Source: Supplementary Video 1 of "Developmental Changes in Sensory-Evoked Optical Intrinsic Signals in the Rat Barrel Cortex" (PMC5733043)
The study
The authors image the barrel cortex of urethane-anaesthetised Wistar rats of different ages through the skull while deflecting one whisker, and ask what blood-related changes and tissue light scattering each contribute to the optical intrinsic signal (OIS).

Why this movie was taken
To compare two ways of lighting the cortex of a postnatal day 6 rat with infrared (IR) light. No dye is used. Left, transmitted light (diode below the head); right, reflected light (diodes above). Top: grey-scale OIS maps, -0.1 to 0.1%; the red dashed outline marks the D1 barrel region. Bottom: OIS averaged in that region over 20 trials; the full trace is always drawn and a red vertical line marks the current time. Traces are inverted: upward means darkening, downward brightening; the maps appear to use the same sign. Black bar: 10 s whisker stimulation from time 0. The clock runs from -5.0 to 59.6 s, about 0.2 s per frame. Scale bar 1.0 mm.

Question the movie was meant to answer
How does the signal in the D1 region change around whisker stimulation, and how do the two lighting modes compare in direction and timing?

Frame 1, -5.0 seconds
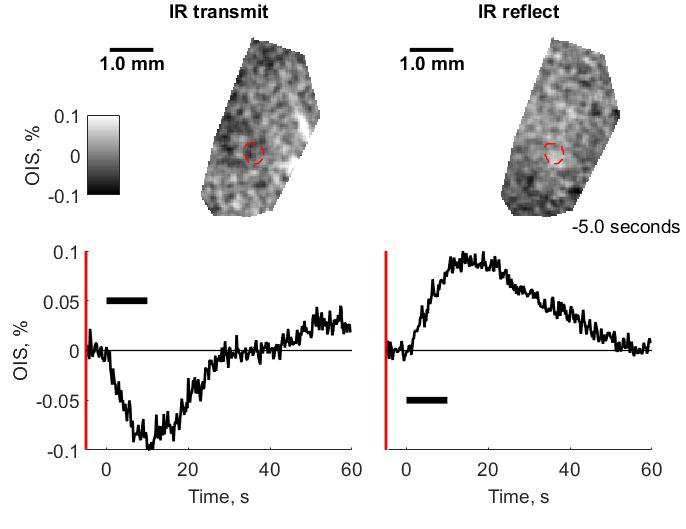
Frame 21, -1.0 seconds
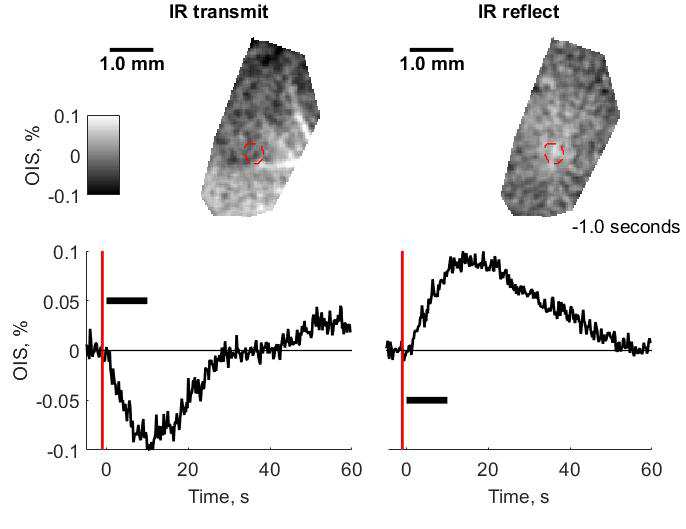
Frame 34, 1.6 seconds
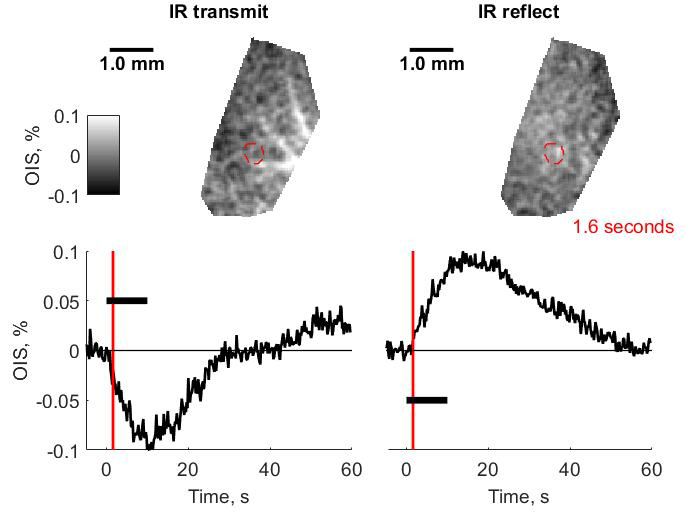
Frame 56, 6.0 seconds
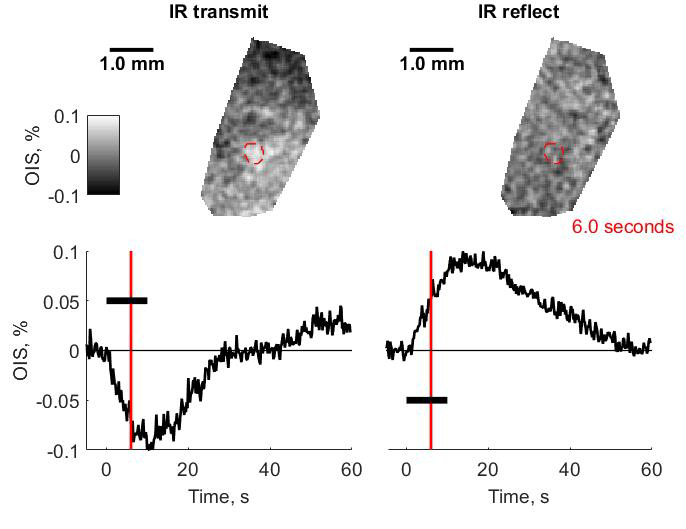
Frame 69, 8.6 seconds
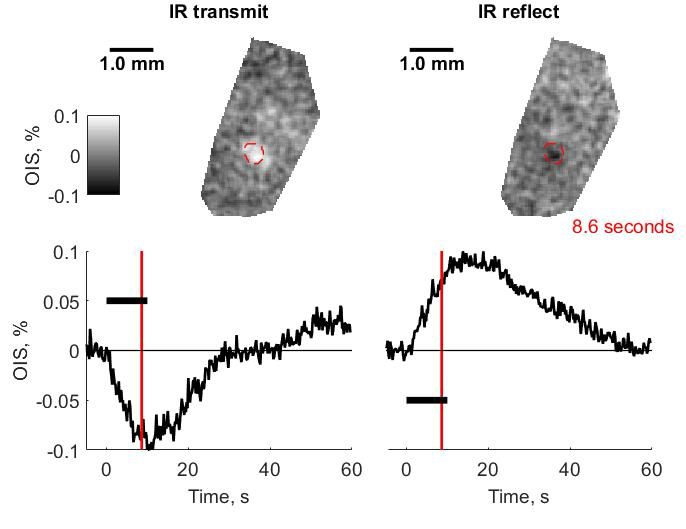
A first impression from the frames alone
Vessel-like branches reverse from light to dark after the whisker moves, without a match in reflection. The branches are clearly light before and just after stimulus onset, fade by about 8 s, appear as dark lines by about 14-23 s, and only partly regain lightness at the end. The start is locked to the stimulus and the course is slower than in the column. This suggests that larger vessels fill with more blood in a six-day-old rat, whose neurovascular coupling is often described as immature. Absence from reflection is unexplained: the vessels may lie deep, shadow light from below, or be draining veins or sinuses. The light-to-dark reversal itself partly reflects normalisation to the recording average, but the change over time does not.

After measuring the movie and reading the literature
Surface vessels darken seconds after whisker stimulation
In one six-day-old rat lit from below, three vessel-like branches near the active whisker spot began to darken about 4-5 seconds after whisker stimulation started and were darkest at about 15-21 seconds, probably because the vessels held more blood, although the cause was not tested.

The cause could not be tested: there is one movie of one rat, with no vessel image and no unstimulated run. What can be shown is the event itself.

When one whisker of this six-day-old rat is moved, its barrel brightens in transmitted infrared light within about a second and a half. Beside it, 3 of 3 thin branches (8 of 8 segments) do something slower. Flat before the stimulus, they reach 20% of their darkening at about 4-5 s and half at 8-9 s, are darkest at 15-21 s, and keep about 40% of the change at the end. The farthest lies 1.2-2.0 mm from D1. The pooled drop is some 25 times baseline noise, single-signed across the strip, and unrelated to the flickering tilt of the map.

The light-to-dark reversal is a display effect: pixels average near mid-grey over the movie, while the published baseline-referenced map shows only darkening. Reflection shows nothing above roughly 10-15% of the transmission change. Infrared reflection has little vessel contrast in a raw frame, which may be why.

More blood, or more oxygenated blood, in surface vessels fits best: the shape, the delay, absorption by both haemoglobins at 860 nm, and vessel-like lines that vanish with CNQX in one other map. Several results count against a simple version. RED reflectance of the same example lacks the branches. The far branch does not widen. A mixture of D1 scattering and absorption fits every branch (R2 0.87-0.92), so part of the early darkening could be a static shadow sharpened by clearer tissue. Scattering alone fits badly, and the flanks do not clearly brighten.

The paper shows these branches in Fig 4A and others in Fig 7A without comment, and plots no vessel trace. It does report delayed hyperaemia in the neonatal barrel. Pial artery dilation after whisker stimulation is known in awake mice. The time course here is a neonatal example of a known kind of event.

A bolder reading is that large vessels respond before the column's blood volume rises. It holds for 2 of 2 barrels when the two lighting modes are weighted 0.8-1.6, but at 0.6 the lag almost vanishes in D1 and is gone in A1. I therefore rate it unlikely to be established. Vessel traces in green light, with an unstimulated control in several pups, would decide it.

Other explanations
1. Clearer tissue sharpens a static vessel shadow (about 18% as main cause; a share cannot be excluded). For: D1 scattering plus absorption estimates fit all 3 branches (R2 0.87-0.92), with small residuals, and the early fall is then mostly the scattering term. Against: scattering alone fits badly (R2 -0.95); no flank brightens clearly (scattering estimate without reference: far branch -0.002 to -0.029, oblique -0.002 to +0.003, horizontal -0.004 to -0.020). The flank test is relative, because the recordings are already corrected by a reference region.
2. Blood pressure, arousal or another whole-body change timed by the stimulus (about 8%). For: segments begin nearly together and 42% remains at the end. Against: lines absent after CNQX in one map, with a smaller window; wavelength of that map not stated in its legend, RED by context.
3. Motion, tilt, drift or normalisation (about 4%). Against: single-signed profile, low tilt correlation, flat baseline. Normalisation explains the apparent sign change only.
4. Deep sinus or bone vessel: a variant of the main reading; depth not measured.

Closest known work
PMC5733043 (opened; nearest): branches visible in Fig 4A, delayed blood response measured in the barrel. Left as new: only the vessel time course in one rat.
PMC8099888 (read in part): neonatal rat barrel cortex with IR transmission; scattering and haemoglobin under anaesthetics; no vessel time course in the parts read.
PMC7481125 (passages): awake mice, pial artery widest 1.3-2 s after a 0.3 s whisker stimulus, spreading upstream at about 1.6 mm/s; same kind of event, vessel type known, much faster.
PMC8313501 (review, passages): cites Kozberg 2013 for decreased flow in young rats up to P18; opposite sign. Kozberg 2013 (PMC3600493) was not accessible.
PMC10352318 (passages and abstract): P15 mice, small blood-volume rise often followed by a large fall.

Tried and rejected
First reflection measurement used a wrong panel offset and gave zeros; repeated at 300 px, ring-aligned. Travel along branches: none resolved. Widening: none. Vessel-before-column order: not robust to mode weighting, so lowered. The -0.02 reflection dip at the horizontal branch is put down to the neighbouring dark D1 spot, not proved. One guessed paper id was an unrelated zebrafish paper.

